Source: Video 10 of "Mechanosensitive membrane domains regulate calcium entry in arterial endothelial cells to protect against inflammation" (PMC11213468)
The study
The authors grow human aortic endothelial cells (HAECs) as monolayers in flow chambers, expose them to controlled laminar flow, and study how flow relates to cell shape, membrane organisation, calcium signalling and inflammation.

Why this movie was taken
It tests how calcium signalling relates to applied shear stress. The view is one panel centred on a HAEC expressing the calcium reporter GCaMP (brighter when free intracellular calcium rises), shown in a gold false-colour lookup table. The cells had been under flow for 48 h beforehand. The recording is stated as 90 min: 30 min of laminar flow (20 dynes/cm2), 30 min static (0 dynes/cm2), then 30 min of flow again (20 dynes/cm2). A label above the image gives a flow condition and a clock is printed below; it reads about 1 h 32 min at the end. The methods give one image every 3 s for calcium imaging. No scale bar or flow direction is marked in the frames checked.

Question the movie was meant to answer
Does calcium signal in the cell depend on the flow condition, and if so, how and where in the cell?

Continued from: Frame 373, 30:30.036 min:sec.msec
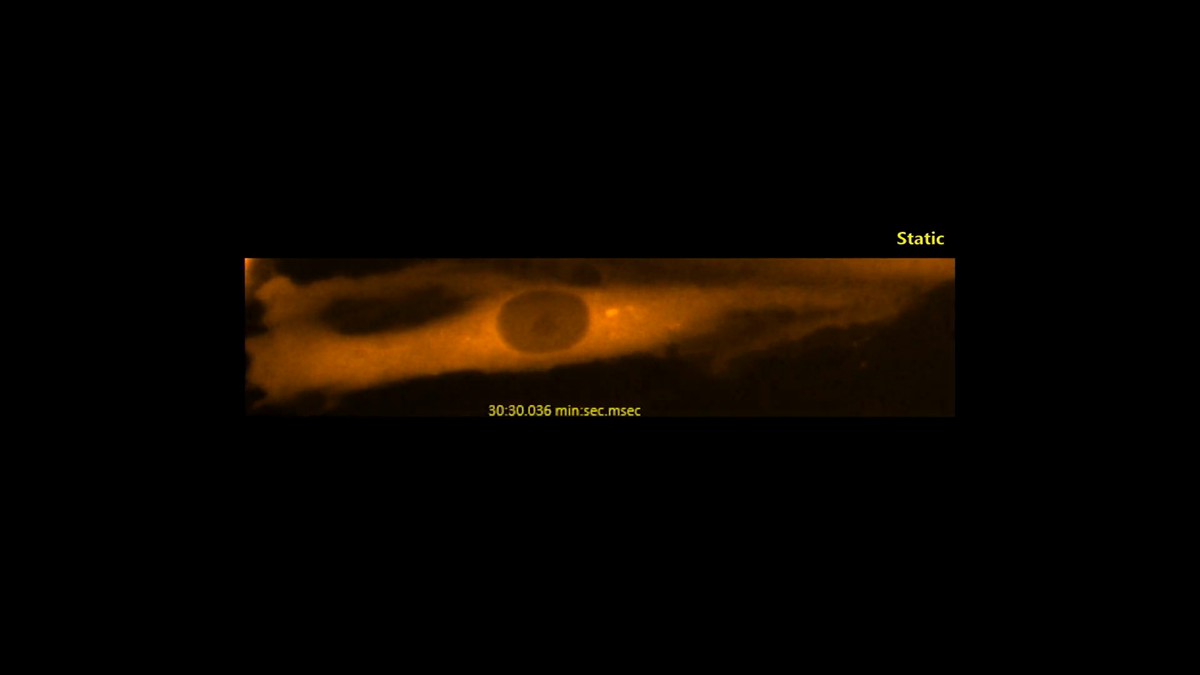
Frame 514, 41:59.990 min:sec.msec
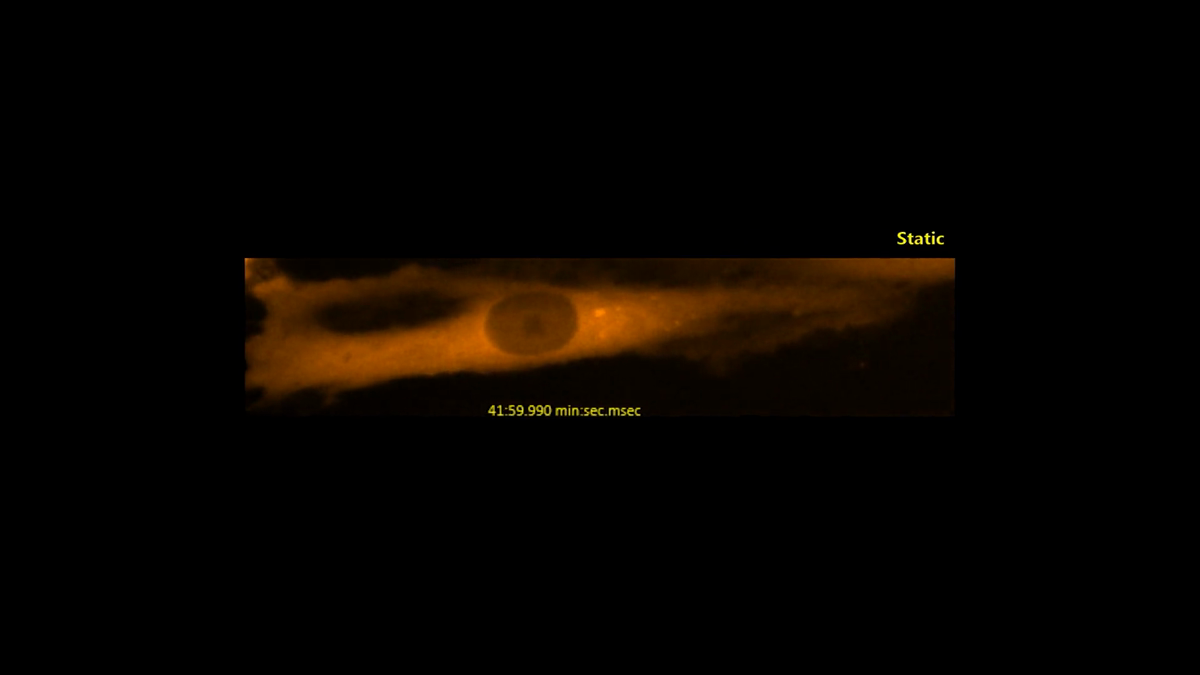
The cell shows no calcium burst during these 11.5 min without shear. GCaMP in the tapered arm stays near rest in every image, with none of the small rises seen under flow, and no new calcium-active site appears elsewhere. This would fit entry channels that need ongoing shear to open, or a loss of flow-evoked ATP release, but it is still weak evidence: the arm was quiet just as long under flow between 14:30 and 26:00. The resting signal declines gently, but the neighbouring cell and the dark surroundings dim too, so bleaching or focus explains this better than lower calcium.

The nucleus begins to move toward the broad end within about a minute of flow stopping, after holding still for half an hour of flow, and has shifted about 5% of its own length by 41:59. The largest perinuclear spot moves the same way and about three times as far, while cytoplasmic landmarks in the broad end move less. In other endothelial cells, flow drags the nucleus downstream against the resistance of actomyosin (PMC3798183), so this may be recoil as the drag disappears; motor-driven repositioning is an alternative. The cell remains elongated, so its flow-adapted shape outlasts the force. The dark patch along the neighbouring border largely fades by about 36:30, suggesting local thinning or separation has reversed, although it could also be a structure within the neighbour.

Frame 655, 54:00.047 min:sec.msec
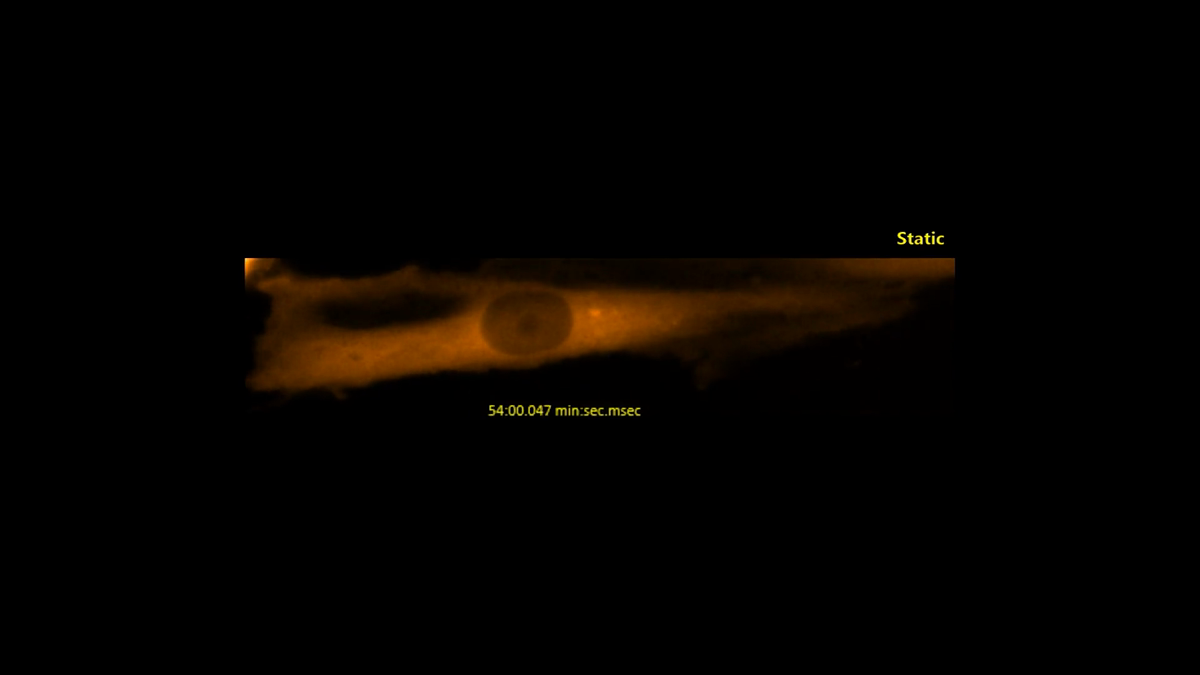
The cell stays calcium-quiet, now about 24 min into the static period, while its broad end slowly pulls back. GCaMP in the tapered arm shows no burst and no small rise in any image, now spaced 30 s apart for longer than the longest wait between clear bursts under flow, about 17 min. This is the silence expected if firing needs shear, although bursts much shorter than 30 s could still be missed. Resting GCaMP drifts down, but the nucleus, the neighbour along the arm and the dark surroundings dim together, so bleaching or focus drift explains this better than lower calcium.

The margin of the broad end withdraws over minutes, partly reversing the spreading seen under flow. Weaker adhesion or actomyosin contraction probably drives this, though one cell cannot show that lost shear caused it. A neighbour beside that end brightens steadily, more like thicker cytoplasm moving into view than a brief calcium burst, although a slow calcium rise is possible. The nucleus drifts slightly farther toward the broad end, so the cell stays motile inside while remaining elongated.

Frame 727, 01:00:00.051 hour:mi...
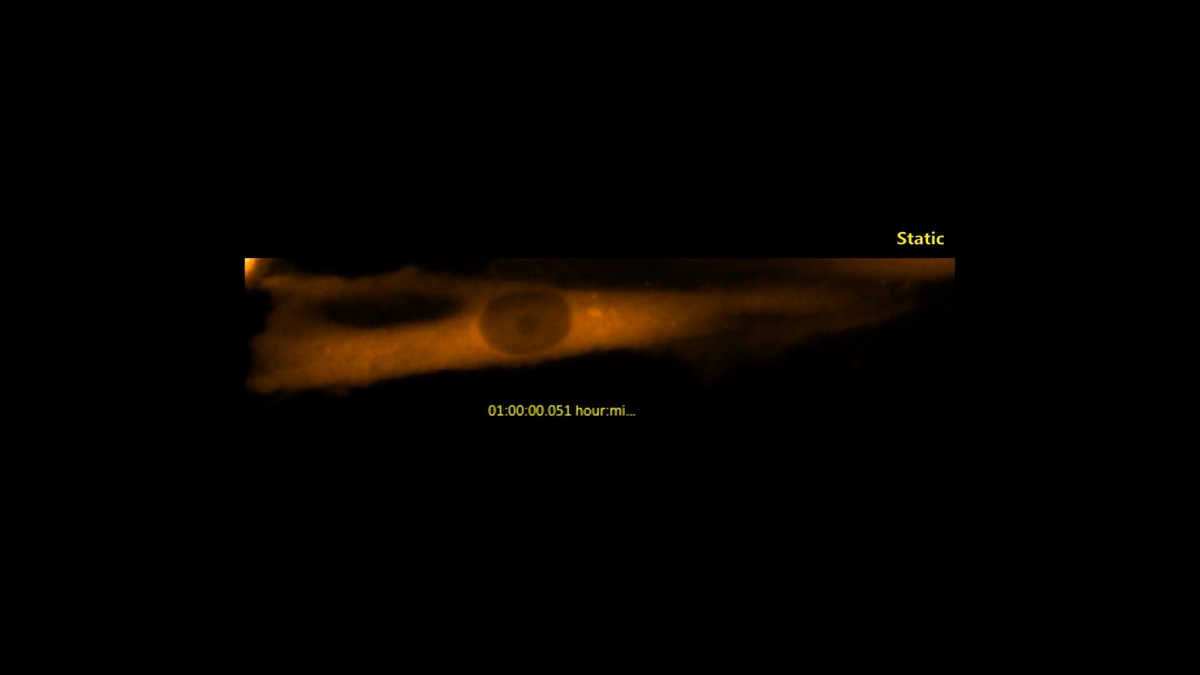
The cell stays calcium-quiet to the end of about 30 min without shear. GCaMP in the tapered arm shows no burst in any image up to 1:00:00, and no other part of the cell takes over. The same 30-s sampling caught four clear bursts and four smaller rises in this arm during the preceding 30 min of flow, so the silence now strongly suggests that firing needs ongoing force, probably because mechanosensitive channels stay closed or flow-evoked ATP release has stopped. The return of flow is the better test: renewed bursts in the same arm would show that the site survived and had lacked its stimulus, rather than being bleached or damaged.

The cell keeps its elongated form but still remodels slowly. The pointed corner of the arm grows fainter, and a small projection on the broad end's lower margin shrinks, probably through local retraction or thinning. A small bright point beside the nucleus persists from 55:00 to 57:00 and is gone by 58:00, more likely a vesicle moving through focus than calcium. The nucleus ends about 7% of its own length nearer the broad end than under flow.

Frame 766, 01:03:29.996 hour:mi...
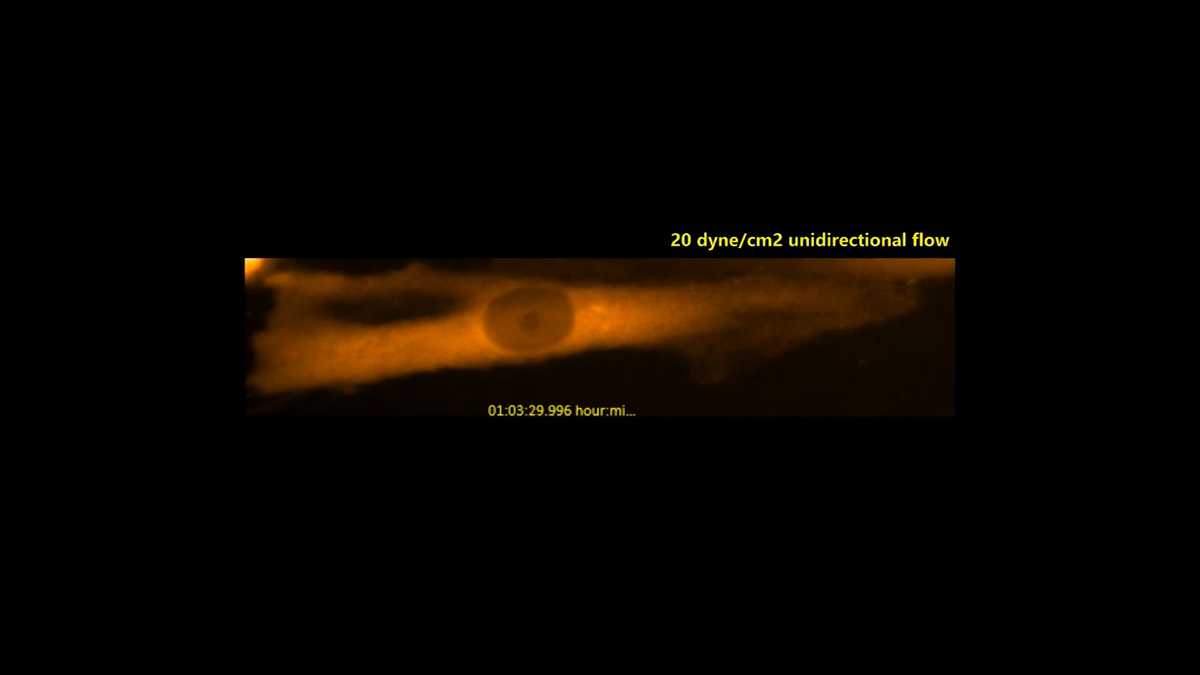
The cell fires a calcium burst from the tapered arm within 3 min of shear returning. The flow label is back by 1:01:00; GCaMP in the arm is at rest through 1:02:30, clearly brighter at 1:03:00 and back near rest by 1:03:29. Calcium rises by roughly half to three quarters in the middle and outer part of the strand beyond the dark streak, less toward the free margin and little at the tip, while the cytoplasm beside the nucleus and the broad end do not follow. A burst so soon after half an hour of silence, in the same arm, means the site survived and had probably lacked its stimulus. It is one event, and chance timing remains possible.

The whole field also brightens by 1:00:30 and stays brighter. The nucleus, the neighbouring cells and the dark area outside the cell gain signal along with the cytoplasm, so a focus or background change as flow restarted explains most of it, and a whole-cell calcium rise is not needed.

The nucleus shifts slightly back toward the arm over the first few minutes, recovering about a quarter of the displacement built up during stasis, as renewed drag would predict, though the focus change makes this tentative. A small indentation at the margin beside the nucleus is visible at 1:01:00 and gone by about 1:02:00, perhaps a brief deformation as drag returned. The elongated form is otherwise retained.

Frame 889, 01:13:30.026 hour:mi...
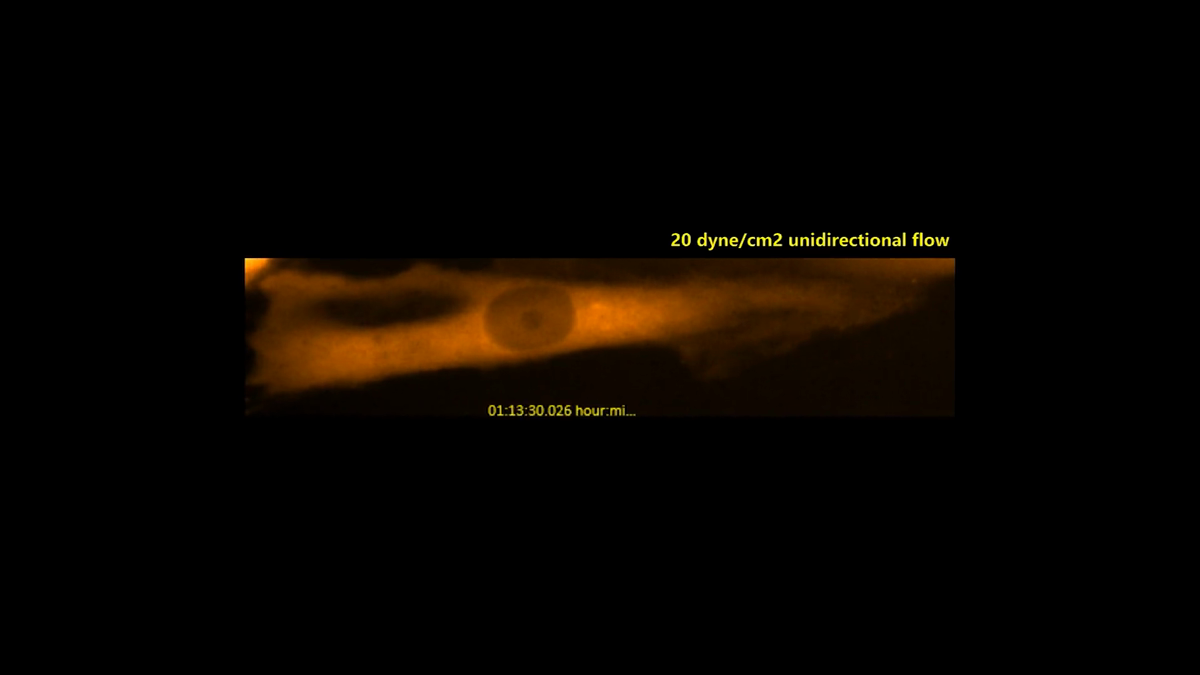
The cell goes back to weak calcium activity after its first burst under renewed shear. GCaMP in the tapered arm shows no strong burst from 1:03:30 to 1:13:30, but the strand beyond the dark streak brightens by about 10% at 1:10:00 and 15% at 1:11:30, each time in a single image and returning to rest by the next. No comparable rise was seen during half an hour without flow. A few channels or store-release sites are probably opening without recruiting the rest; each could equally be one edge of a burst caught between images. Ten minutes without a strong burst is not unusual under flow, since a similar gap occurred in the first flow period.

GCaMP eases down across the cell, most visibly in the broad end and arm; bleaching or focus drift could explain this as well as lower calcium. A compact bright point on the arm side of the nucleus is visible at 1:10:00 and 1:12:00, slightly displaced, and gone by 1:13:30, more likely a moving vesicle than a calcium microdomain. The cell keeps its elongated shape.

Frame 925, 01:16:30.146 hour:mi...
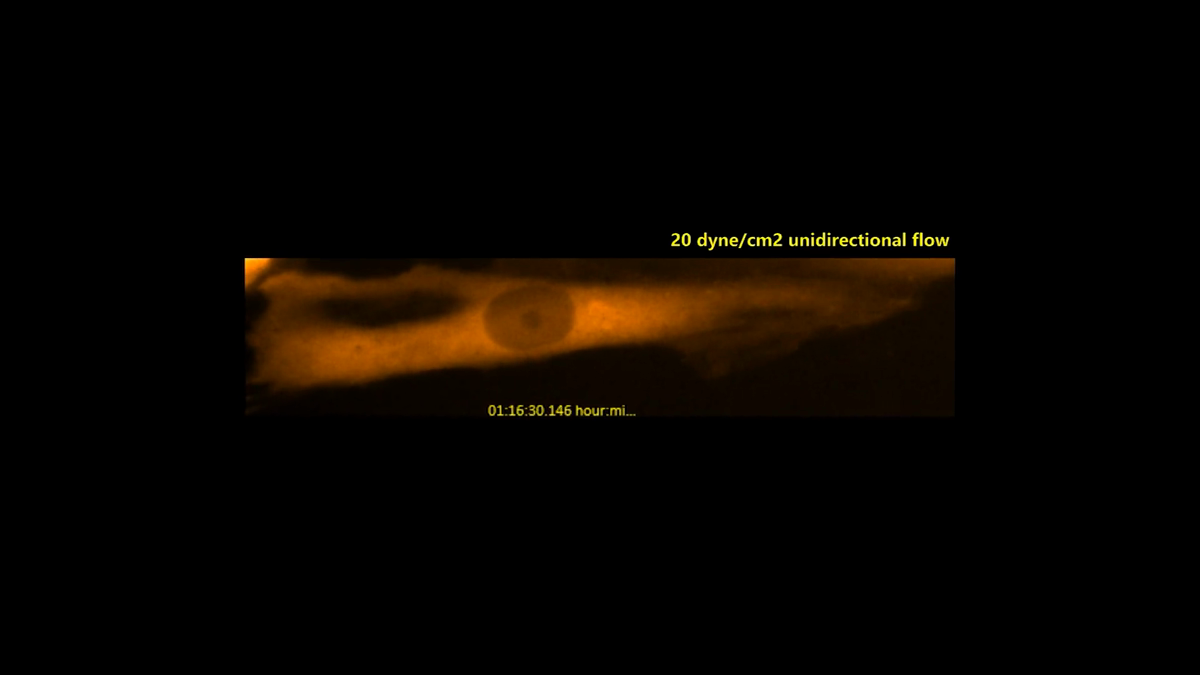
The cell fires a strong calcium burst from its tapered arm, 11 min after the one at 1:03:00, with shear unchanged. GCaMP there is dim at 1:13:30, bright at 1:14:00 and back near rest by 1:14:30, the same under-a-minute rise and clearance as in the first flow period. It is the strongest burst since flow returned, which makes bleaching or damage a poor explanation for the static silence.

Calcium rises most in the outer part of the strand beyond the dark streak from the free margin, and only weakly nearer that margin. The tip, perinuclear cytoplasm and broad end barely change, so channels or store-release sites clustered in this strand probably fire while pumps and buffers contain the spread.

A second burst under renewed flow in the same arm supports shear dependence. Others could have fallen between images in either condition.

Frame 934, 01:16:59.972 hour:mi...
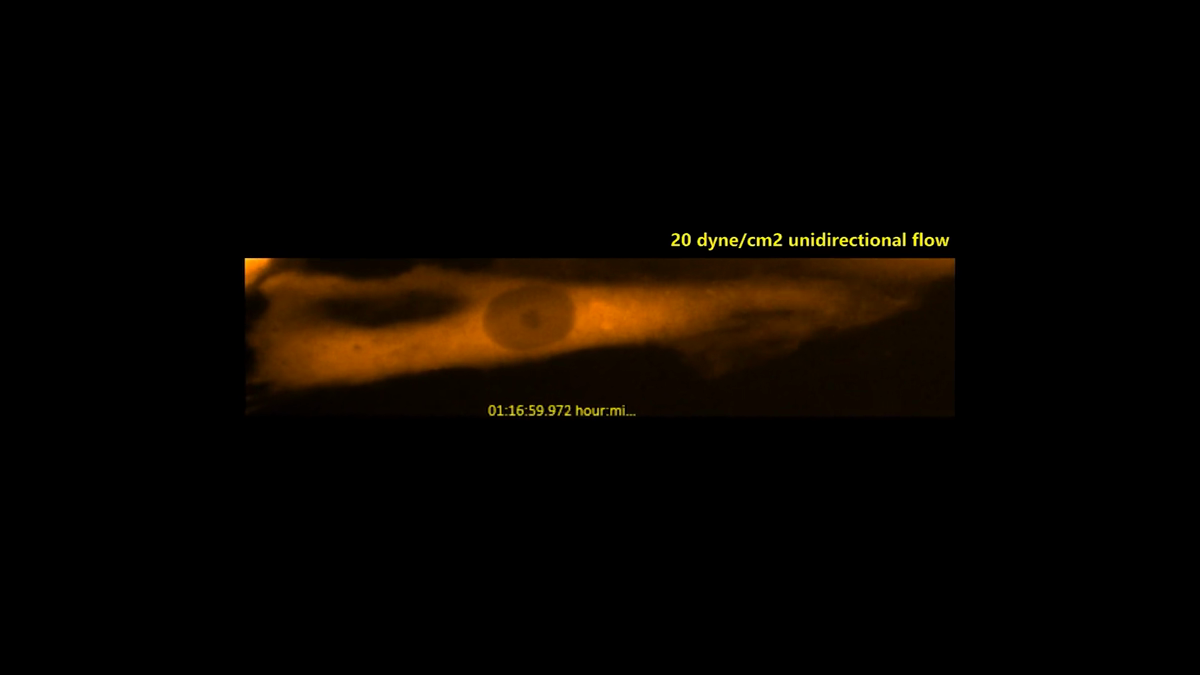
The cell raises calcium weakly in its tapered arm again, about 3 min after the last burst, with flow unchanged at 20 dynes/cm2. GCaMP is at rest at 1:16:30 and modestly brighter by 1:16:59, by about a fifth in the outer part of the strand that led the 1:14:00 burst, and less so across the dark streak toward the free margin. The streak, perinuclear cytoplasm, broad end and neighbouring cell barely brighten with it, so local calcium fits better than illumination or focus.

The weak rises near 9:00 and 13:59 also came about 3 to 3.5 min after a strong burst, but others came 1 min (2:00) or 7 to 8.5 min (1:10:00, 1:11:30) after one, so no fixed recovery time is evident. Stores or channels may often be ready for a small release without recruiting the whole site. This could equally be the edge of a full burst, since one image cannot show whether calcium is climbing or falling. Either way, small and large rises share this strand, which stays excitable under flow.

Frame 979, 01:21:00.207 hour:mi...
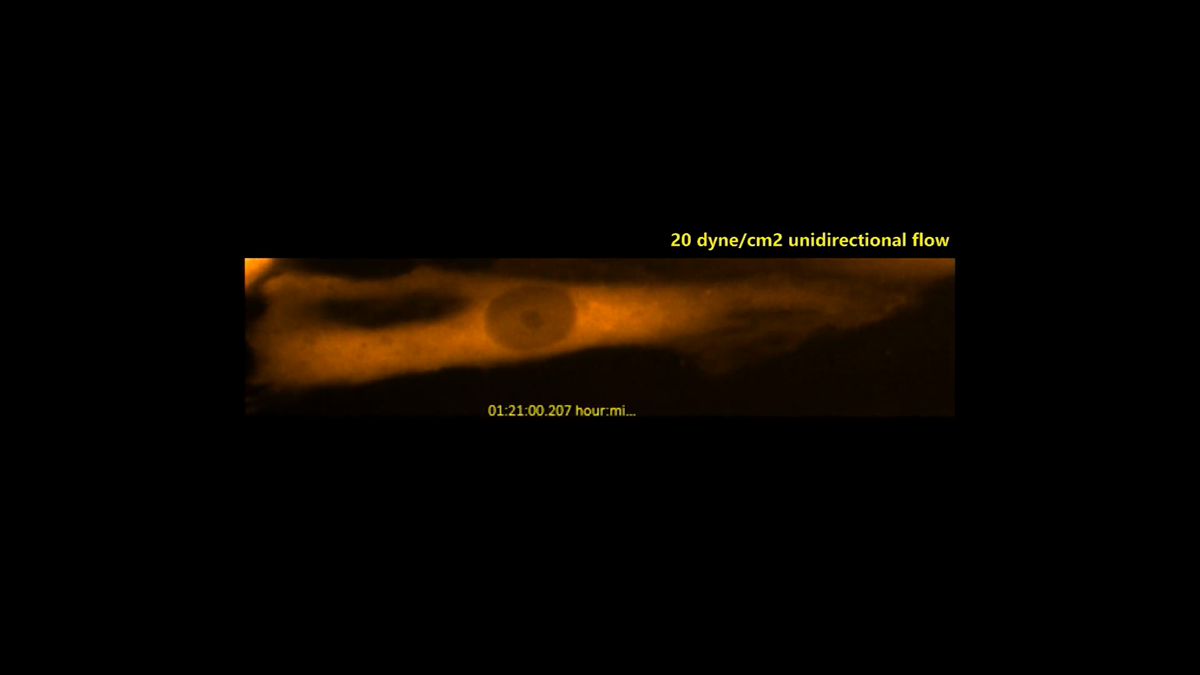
The cell clears the weak calcium rise in its tapered arm and goes quiet again, with shear still at 20 dynes/cm2. GCaMP in the outer strand has dropped by 1:17:30 and stays low in every image through 1:21:00, while the perinuclear cytoplasm and broad end change little. Pumps probably removed the calcium within about half a minute, as after the larger bursts. No later image catches the rise growing, which suits a small, self-limited release or the tail of a burst already fading.

A 5 to 5.5 min rhythm would place the next burst near 1:19 to 1:19:30. The cell is quiet at 1:19:00, 1:19:30 and 1:20:00, which argues against a strict rhythm, although a burst shorter than 30 s could fit between images. Steady shear again fails to hold calcium high.

A faint bright point in the arm at 1:18:30 and 1:19:00 shifts slightly and is gone by 1:20:00, more likely a vesicle than a calcium microdomain.

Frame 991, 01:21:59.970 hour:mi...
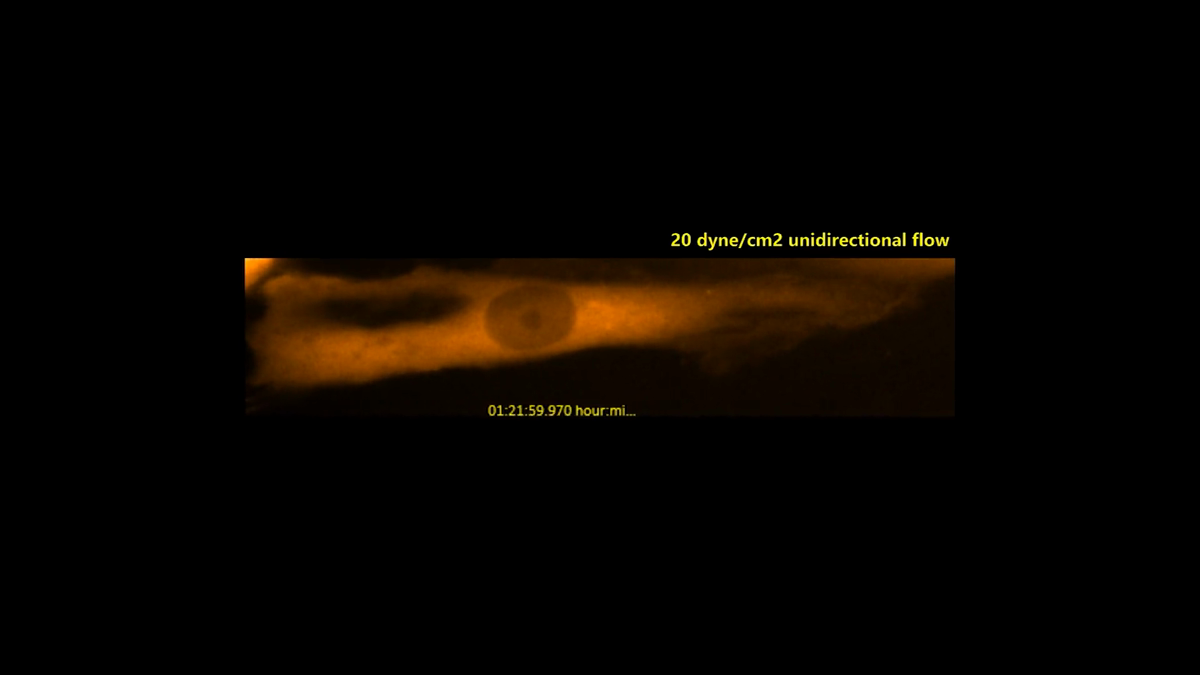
The cell makes another small calcium rise, with shear still at 20 dynes/cm2. GCaMP in the outer strand of the tapered arm is about 15% brighter at 1:21:30 and back at rest by 1:21:59, while the perinuclear cytoplasm and broad end hold steady. The change is somewhat weaker than the rise at 1:16:59 but similar to the one at 1:11:30, lies in the strand that fired at 1:14:00, and exceeds anything seen in that strand during stasis. A few channels or store-release sites may have opened briefly, or this could be the edge of a burst that fell between images.

No strong burst has been caught for about 8 min, longer than the roughly 5-min spacing early in the first flow period. Restored shear therefore permits firing without reliably driving it at that pace, unless bursts were missed. The cell keeps its shape and nuclear position.

